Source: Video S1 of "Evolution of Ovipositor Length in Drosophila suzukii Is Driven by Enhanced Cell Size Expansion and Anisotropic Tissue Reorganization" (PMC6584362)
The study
The authors compare how the egg-laying organ (ovipositor) forms in Drosophila melanogaster and D. suzukii, whose adult ovipositors differ in size and shape. They measure the tissue and its cells in staged pupae and film living D. melanogaster pupae.

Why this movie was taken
To follow individual cells and their contacts in the external cell layer of one ovipositor plate. The pupa is D. melanogaster carrying E-cadherin::GFP (knock-in) and Sqh::mCherry; the grey signal outlines the cells, presumably E-cadherin::GFP at cell junctions. Frames are maximum projections of 40-50 confocal planes 0.8 µm apart, taken every 7 min. The clock shows hours after puparium formation (h APF), from 36:00 to 44:10. Overlay from computer tracking: light yellow, a clone of 233 tracked cells; green, cells gaining a contact; red, cells losing a contact; stronger yellow, cells doing both at once. The large round cells are sensory bristle cells. Proximal is left, dorsal is top. Scale bar 5 µm.

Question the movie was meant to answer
Do cells of the plate exchange neighbours during this period, and if so, along which directions are contacts gained and lost?

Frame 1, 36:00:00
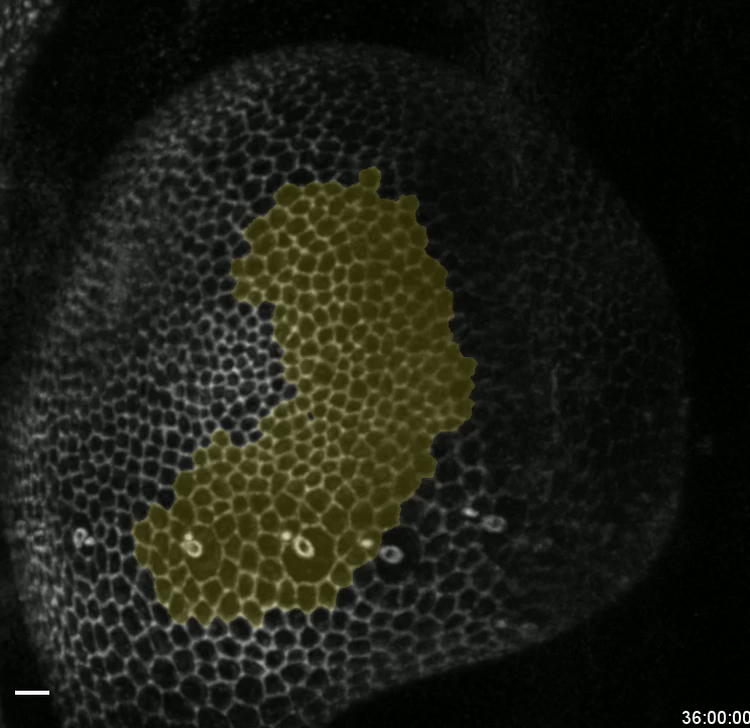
The ovipositor plate is a curved epithelial sheet that will later secrete the cuticle of the egg-laying blade, and at 36 h APF it is still broad and rounded. Its external cells are held together near their apices by adherens junctions, which presumably give the outlines here through E-cadherin::GFP. In other epithelia, myosin II (whose light chain is Sqh) shortens selected junctions until four cells meet, and a new junction then grows at an angle to the old one. Repeated in a consistent direction, such exchanges narrow a tissue along one axis and lengthen it along the other without needing new cells. The experiment asks whether this plate does so, and in which direction.

The sheet is now a continuous, closely packed mosaic. Most tracked cells are compact polygons without strong common elongation, small in the middle and dorsal parts and larger ventrally. The tracked patch runs dorsoventrally, then bends proximally into a row of bristle organs. Each organ shows a strongly labelled ring, two of them inside conspicuously large round cells, probably sockets encircling shafts, so bristle fates are already laid out. No contact changes are marked yet: this is the baseline arrangement. Toward the plate's edges the surface curves away, so projected cell shapes there are less reliable.

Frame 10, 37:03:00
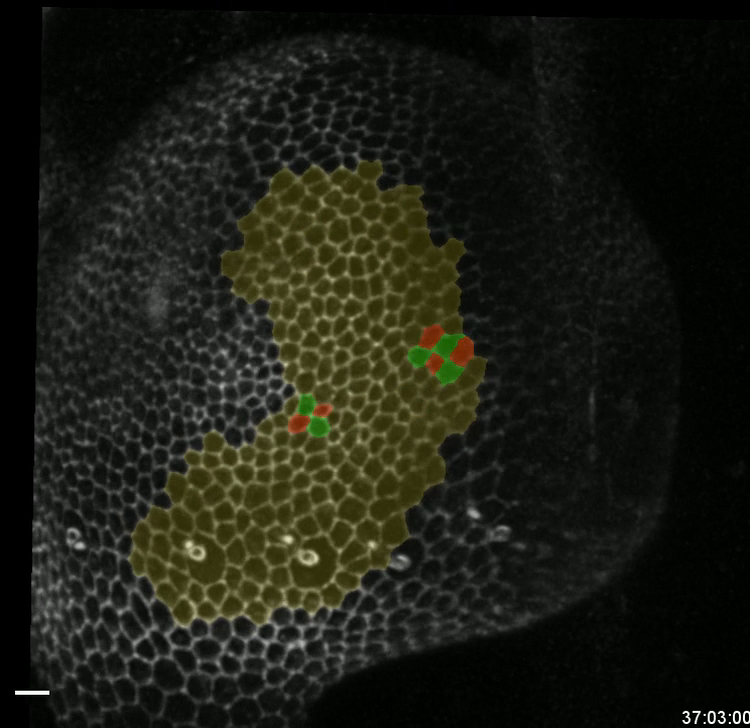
The plate's cells spread their apical surfaces and exchange neighbours at the same time, while the sheet stays sealed. The same tracked cells now cover about 10% more area than at 36:00, and the patch widens by a similar 4-5% along proximal-distal and dorsoventral. This hour is therefore mostly uniform enlargement, probably real apical growth, although some flattening of the curved sheet could add to it.

Neighbour exchange is already frequent, with about 17 quartets over the dorsal, middle and ventral parts. In each, two facing cells lose their shared contact and the two cells beside them meet, as in the T1 exchange described earlier. No direction wins. In about eight, dorsal and ventral cells separate while proximal and distal ones meet, which would locally shorten the tissue along proximal-distal. About six run the other way, including one at 36:21 that gives a large bristle socket cell a new dorsal neighbour, so bristle organs are not locked in place. At the current time two adjoining exchanges on the distal side share cells yet run in nearly opposite directions.

Opposed exchanges should largely cancel in tissue shape. Myosin-driven junction shrinkage probably contributes, but random tension fluctuations would also explain mixed directions.

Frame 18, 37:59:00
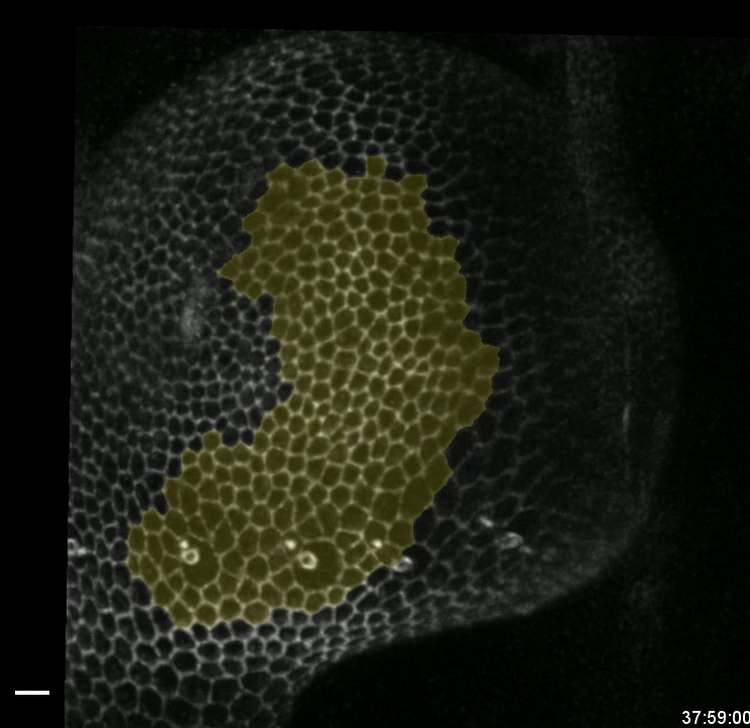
The plate trades neighbours much less often this hour, with about six exchanges against some 17 before, and their direction starts to lean. In four of them, in the middle of the patch and at its distal tip, proximal and distal cells separate while roughly dorsal and ventral ones meet. Each such step locally shortens the tissue dorsoventrally and lengthens it toward distal. A fifth, between the two large bristle organs, is oblique with the same lean; the sixth, at the dorsal-proximal edge, runs the opposite way. Six events are too few to establish a bias, but they weaken the idea of purely random exchange.

The tracked cells keep enlarging, though more slowly: the patch gains about 4% in area, mainly in its middle and ventral parts. It extends some 4% along proximal-distal and 1-2% dorsoventrally. Exchange alone would make the patch shorter dorsoventrally, so cell spreading must supply part of this change. The exchange between the bristle organs involves epidermal cells, while both sockets stay in place. No exchange is marked at 37:59, which fits brief, intermittent remodelling.

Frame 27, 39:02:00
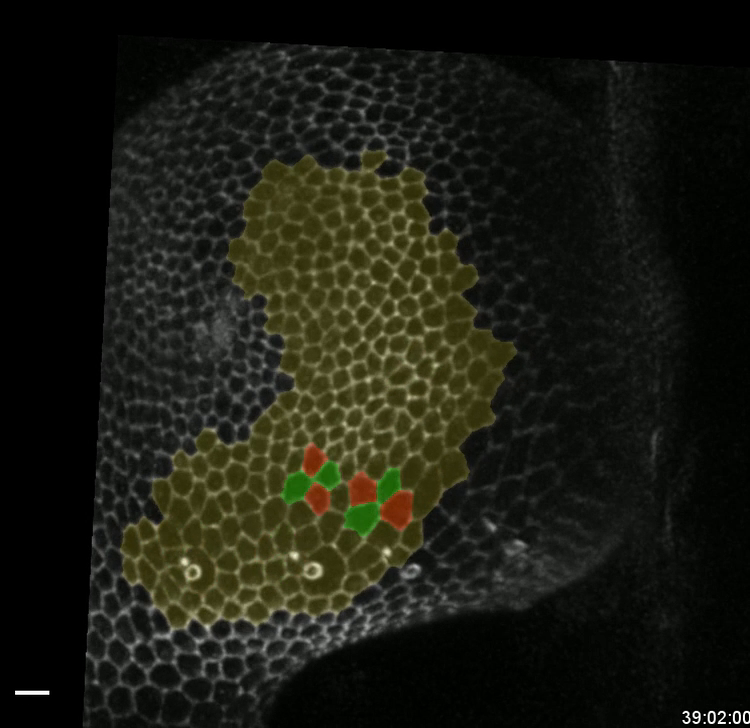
The plate's neighbour exchanges pick up again, to about thirteen this hour, and now share a direction. In nine of them proximal and distal cells separate while dorsal and ventral ones meet. Two are oblique, and only two run the opposite way: one on the distal side at 38:27 and one of the two at 39:02. This strengthens the bias suspected an hour ago, although the numbers are still small.

All but the 38:27 event lie in the ventral half, at the patch's proximal end, around the bristles and toward its distal edge. Dorsal cells, which did exchange neighbours in the first hours, show no marked change now, so activity shifts between regions. Both large sockets lose a contact with a proximal neighbour, showing that bristle organs take part, perhaps because their size strains adjacent junctions.

The patch gains nearly 7% in area, most strongly above the bristles, and lengthens by 5-6% along proximal-distal while its dorsoventral extent grows by up to 3% instead of shrinking. Intercalation can therefore account for only part of the change; cell spreading supplies the rest. Either active junction shrinkage or external pulling could orient the exchanges; these outlines alone cannot separate the two.

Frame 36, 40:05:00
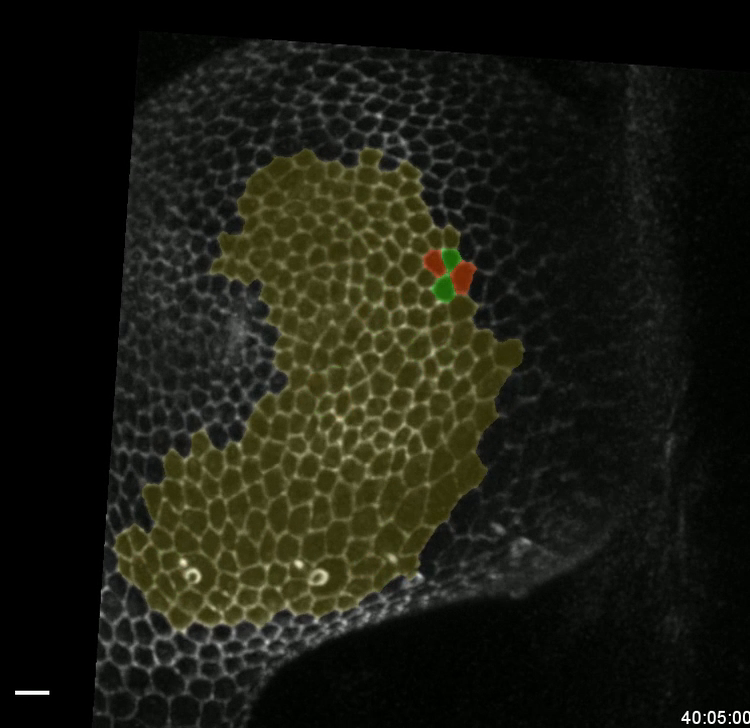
Neighbour exchange spreads beyond the ventral half again while the proximal-distal bias persists. I can follow about eleven new quartets: above the central bristle and beside the proximal and distal ones, through the middle of the patch, and along its distal and dorsal edges. In six, proximal and distal cells separate while dorsal and ventral ones meet, including the one at 40:05. Four are oblique, and one at 39:58 runs the opposite way.

The cells also keep spreading. The patch gains another 6% or so in area, mostly in its middle and ventral parts, with 4-5% along proximal-distal and 1-3% dorsoventrally. Since 36:00 the tracked cells have moved apart almost equally along both axes, roughly 18% and 14%. Many ventral cells have become longer dorsoventrally than across, which would offset the narrowing expected from intercalation. So the sheet enlarges nearly evenly even though its exchanges are oriented.

Exchanges remain brief and scattered, with none marked at 39:30 or 39:37. That probably reflects individual junctions yielding at different times under a shared tension or polarity cue, rather than a coordinated wave.

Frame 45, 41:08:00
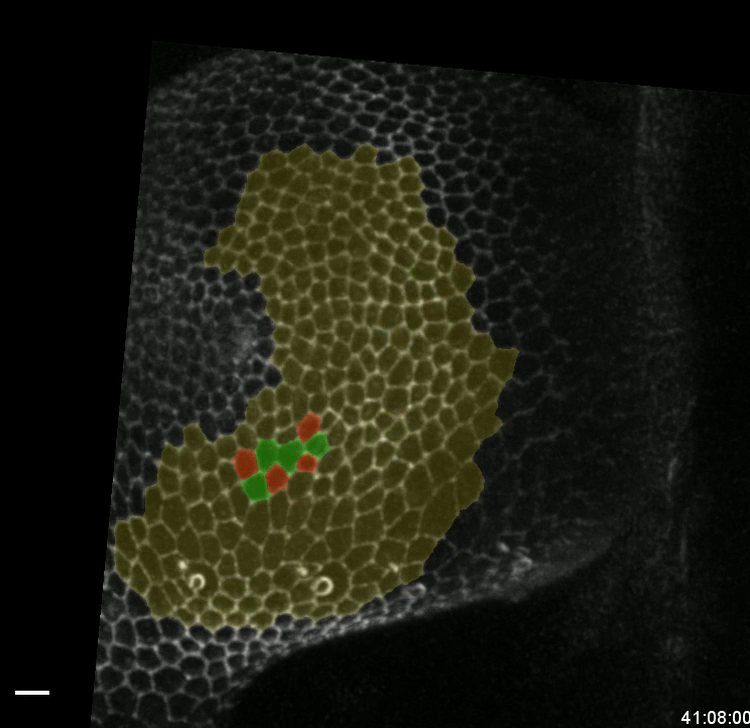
The plate keeps exchanging neighbours, but this hour the exchanges do not favour proximal-distal lengthening. Of about twelve quartets, only three have proximal and distal cells separating while dorsal and ventral ones meet: two at 41:01 in the dorsal half and one at 41:08. Four run the opposite way: three at 40:54 (at the distal-dorsal edge, mid-patch and between the bristle organs) and one at 41:08, next to the usual-direction event. The other five are oblique, mostly above the bristles. So the bias in earlier notes is not steady, although these numbers are small.

The patch has also stopped lengthening along proximal-distal, where its extent changes by only about 1%. Its cells nevertheless continue to spread, adding about 4% in area, now mostly along dorsoventral. Mixed exchanges fit this loss of proximal-distal extension.

The reversed distal-dorsal exchange does not undo the one at 40:05: three of the same cells take part, but a neighbouring junction is lost and the 40:05 contact survives. Probably the orienting tension or polarity cue is weak here, leaving junction fluctuations to decide many outcomes; a real change in stress direction is also possible.

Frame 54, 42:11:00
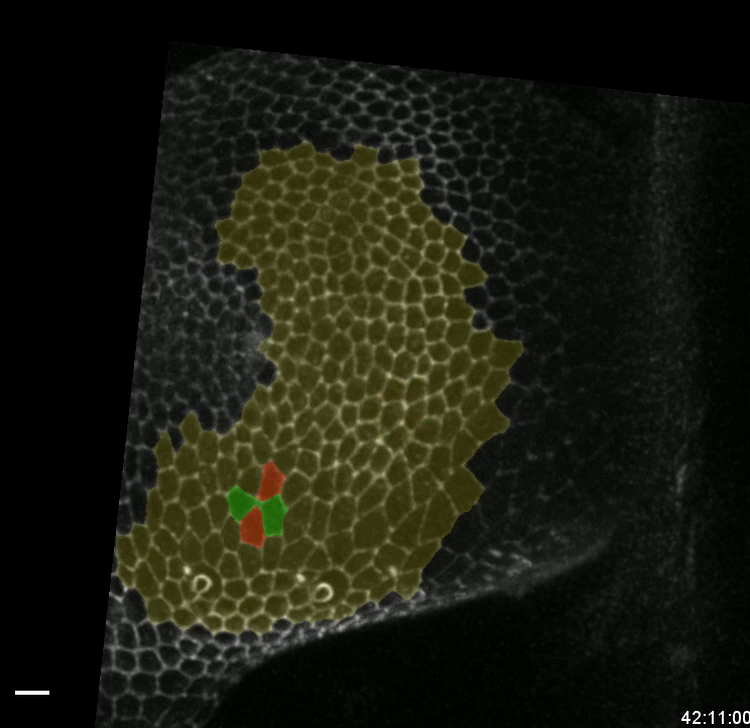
The plate is still remodelling, but more sparsely, and the earlier proximal-distal bias has not returned. Of about eight quartets, four are reversed, with dorsal and ventral cells separating while proximal and distal ones meet (41:22, 41:43, 41:50 and 42:11). Two run in the lengthening direction, 41:29 near the distal edge and 41:57 at the patch's proximal end, and two are oblique.

The exchanges cluster. At 42:11, above the proximal bristle, the proximal cell that gained a distal neighbour at 41:50 gains the next one ventrally; the mid-patch events at 41:22 and 42:04 share three cells. The 41:22 contact is still present at 42:04, so that second step extends the rearrangement rather than flipping it back. Probably one junction yielding shifts tension onto adjacent ones.

Over two hours about eight of twenty exchanges are reversed and five lengthening, which shows that the bias is gone but is too close to even to prove a new stress direction. Cell spreading slows as well: the patch gains under 3% in area, mainly along dorsoventral in its ventral part, and its proximal-distal extent barely changes. Dorsoventral tension could explain this and the ventral cells' elongation, but the outlines report no force.

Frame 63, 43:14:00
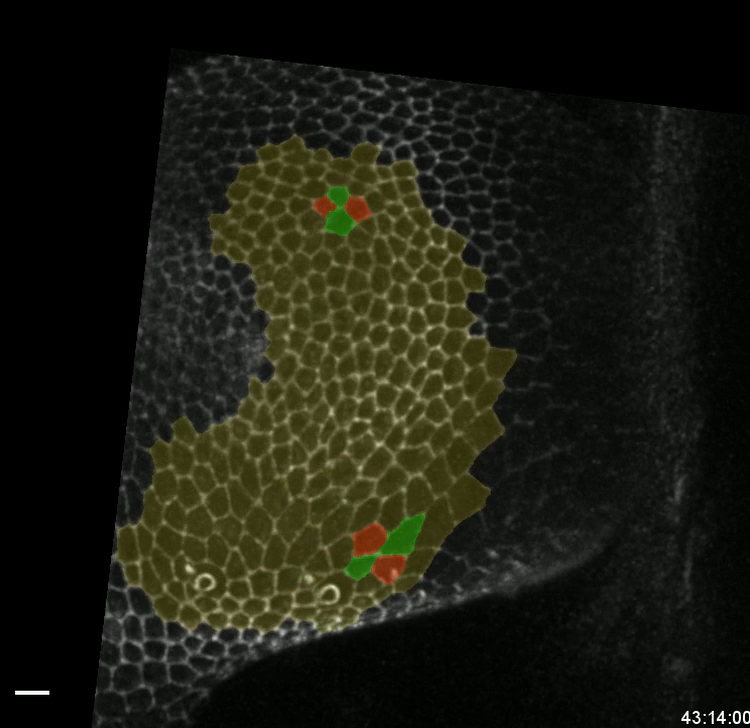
The plate resumes frequent neighbour exchange, about eighteen quartets against eight in the previous hour, without a clear common direction. Around seven run in the lengthening direction (among them 42:18, two at 42:46, 42:53 and 43:14), four are reversed (42:25, 42:46, 43:00 and 43:07) and the rest are oblique. Reversed exchange therefore does not take over, which argues against a tissue-wide change in stress direction.

Direction may instead vary by region. Three lengthening exchanges occur in the dorsal part, which itself extends by about 6% along proximal-distal, while all four reversed ones are ventral, above the bristles. The ventral part is mixed, though, so differing local tensions are only a possibility.

Exchanges still cluster there. Above the proximal bristle, one cell gains a dorsal neighbour at 42:53 and loses its ventral one by 43:00; nearby, two adjoining cells gain and lose contacts together. Probably each exchange reloads adjacent junctions.

Cell spreading is almost finished: the patch gains only 1-2% in area, with its outline about 2% shorter along proximal-distal and about 1% longer dorsoventrally. This turnover thus mostly rearranges cells without reshaping the whole sheet.

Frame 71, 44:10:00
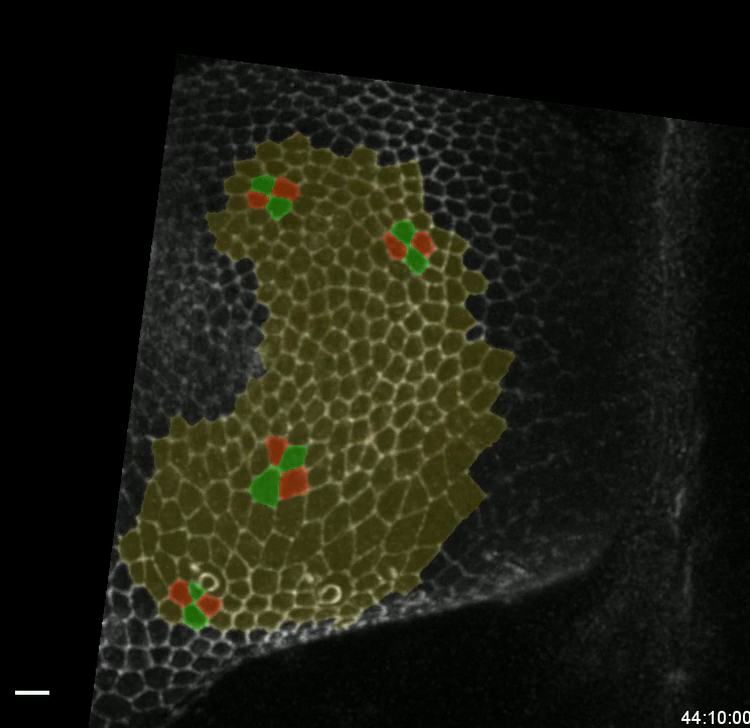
The plate ends the recording with a burst of neighbour exchange in which the lengthening direction returns. Of about 28 quartets, roughly sixteen are lengthening, five are reversed and the rest oblique. None of the four at 43:35-43:42 lengthens, whereas about fifteen of the 22 from 43:49 onward do. The burst includes a row of adjoining exchanges along the dorsal edge at 43:56, then more in the dorsal half, plus one beside the proximal bristle organ at 44:10.

Ventrally, exchanges still chain. Beside the proximal bristle, a cell that loses a ventral neighbour at 43:35 gains a proximal-ventral one at 43:42. The eight dispersed events at 44:03 look more synchronous, perhaps because a tissue-wide tension pulse tips many short junctions together. The newest contacts are too short-lived so far to show that they last.

The patch's area and both spans change by about 1% or less, so spreading has stopped and the burst brings no immediate elongation. Since 37:03 about twice as many exchanges lengthen as reverse. The plate therefore does intercalate with a net proximal-distal bias, but intermittently. Most visible proximal-distal extension came before about 40 h, when the cells were also enlarging in every direction.

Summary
The ovipositor plate is a sealed epithelial sheet whose cells enlarge apically while exchanging neighbours through adherens junctions: one contact is lost and the two flanking cells meet. The same tracked cells cover about 40% more area at the end than at 36:00. Spreading is fastest before about 40 h, slows steadily and has stopped by 44 h. It is strongest in the middle of the patch and above the bristles, weaker dorsally, and absent along the ventral edge.

Exchange is frequent and undirected in the first hour (about 17 quartets), sparse in the second, then from about 38 to 40 h mostly separates proximal from distal cells. From about 40 to 42 h this bias disappears. Mixed exchange follows, with a lengthening-biased burst at 43:49-44:10.

The patch does not simply elongate. From 36:00 to 40:05 its cells move apart by about 18% along proximal-distal and 14% along dorsoventral; afterwards proximal-distal extension stops while dorsoventral spreading continues. Its outline ends about 15% longer along proximal-distal and 8% longer dorsoventrally, but that understates dorsoventral spreading because the ventral edge becomes compressed or turns away. Ventral cells lengthen dorsoventrally, which probably offsets the narrowing that exchanges should cause. Flattening of the curved sheet may add to the apparent growth. The movie does not show whether myosin or external tension drives the exchanges, since the outlines report no force. In the pupal wing, tissue tension can orient them [PMC6131156].

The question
Yes, plate cells exchange neighbours, from the first marked frame at 36:07 onward; I count about 113 exchanges. Roughly five in six new contacts that could be followed up to about 43 h still exist at the end, so most exchanges are lasting. Contacts are more often lost between proximal and distal neighbours and gained between dorsal and ventral ones (40:05; three of four quartets at 44:10), which should lengthen the plate along proximal-distal. The approximate count is 53 such exchanges, 29 reversed (such as 42:11) and 31 oblique; after 37:03 it is 47, 21 and 28. The bias is strongest at about 37-40 h and after 43:49, and absent at 36-37 h and 40-42 h. This is one patch in one pupa, on a projected curved surface. It does not show how much intercalation elongates the plate, because cell spreading and cell-shape change are at least as large.

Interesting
1. The large bristle sockets shrink in both directions while their rings do not, and epidermal cells just above them enlarge and elongate dorsoventrally. Narrowing of the central socket along proximal-distal, by about a quarter, is hard to explain by the edge tilting away, so its apex probably contracts. The other ventral-edge cells mainly shorten dorsoventrally, which tilt alone could cause. The margin may pull on its neighbours. Fairly sure of the pattern, unsure of the cause. Test: measure apical areas on the unprojected surface, image Sqh::mCherry, and cut junctions by laser on both sides of the row.

2. Exchanges chain: at 41:22-42:04, 41:50-42:11, 42:53-43:00 and 43:35-43:42 the same cells take part in successive events. One yielding junction may load the next. Confident of the shared cells, low confidence in the cause. Test: compare event spacing with randomised positions, then ablate single junctions and look for nearby exchanges.

3. Twenty-two exchanges in the last four frames, eight of them dispersed at 44:03, suggest a shared tension pulse. Low confidence, because tracking errors could cause it and later reversals cannot be seen. Test: film more pupae for longer at shorter intervals and compare exchange timing with tissue strain and myosin.

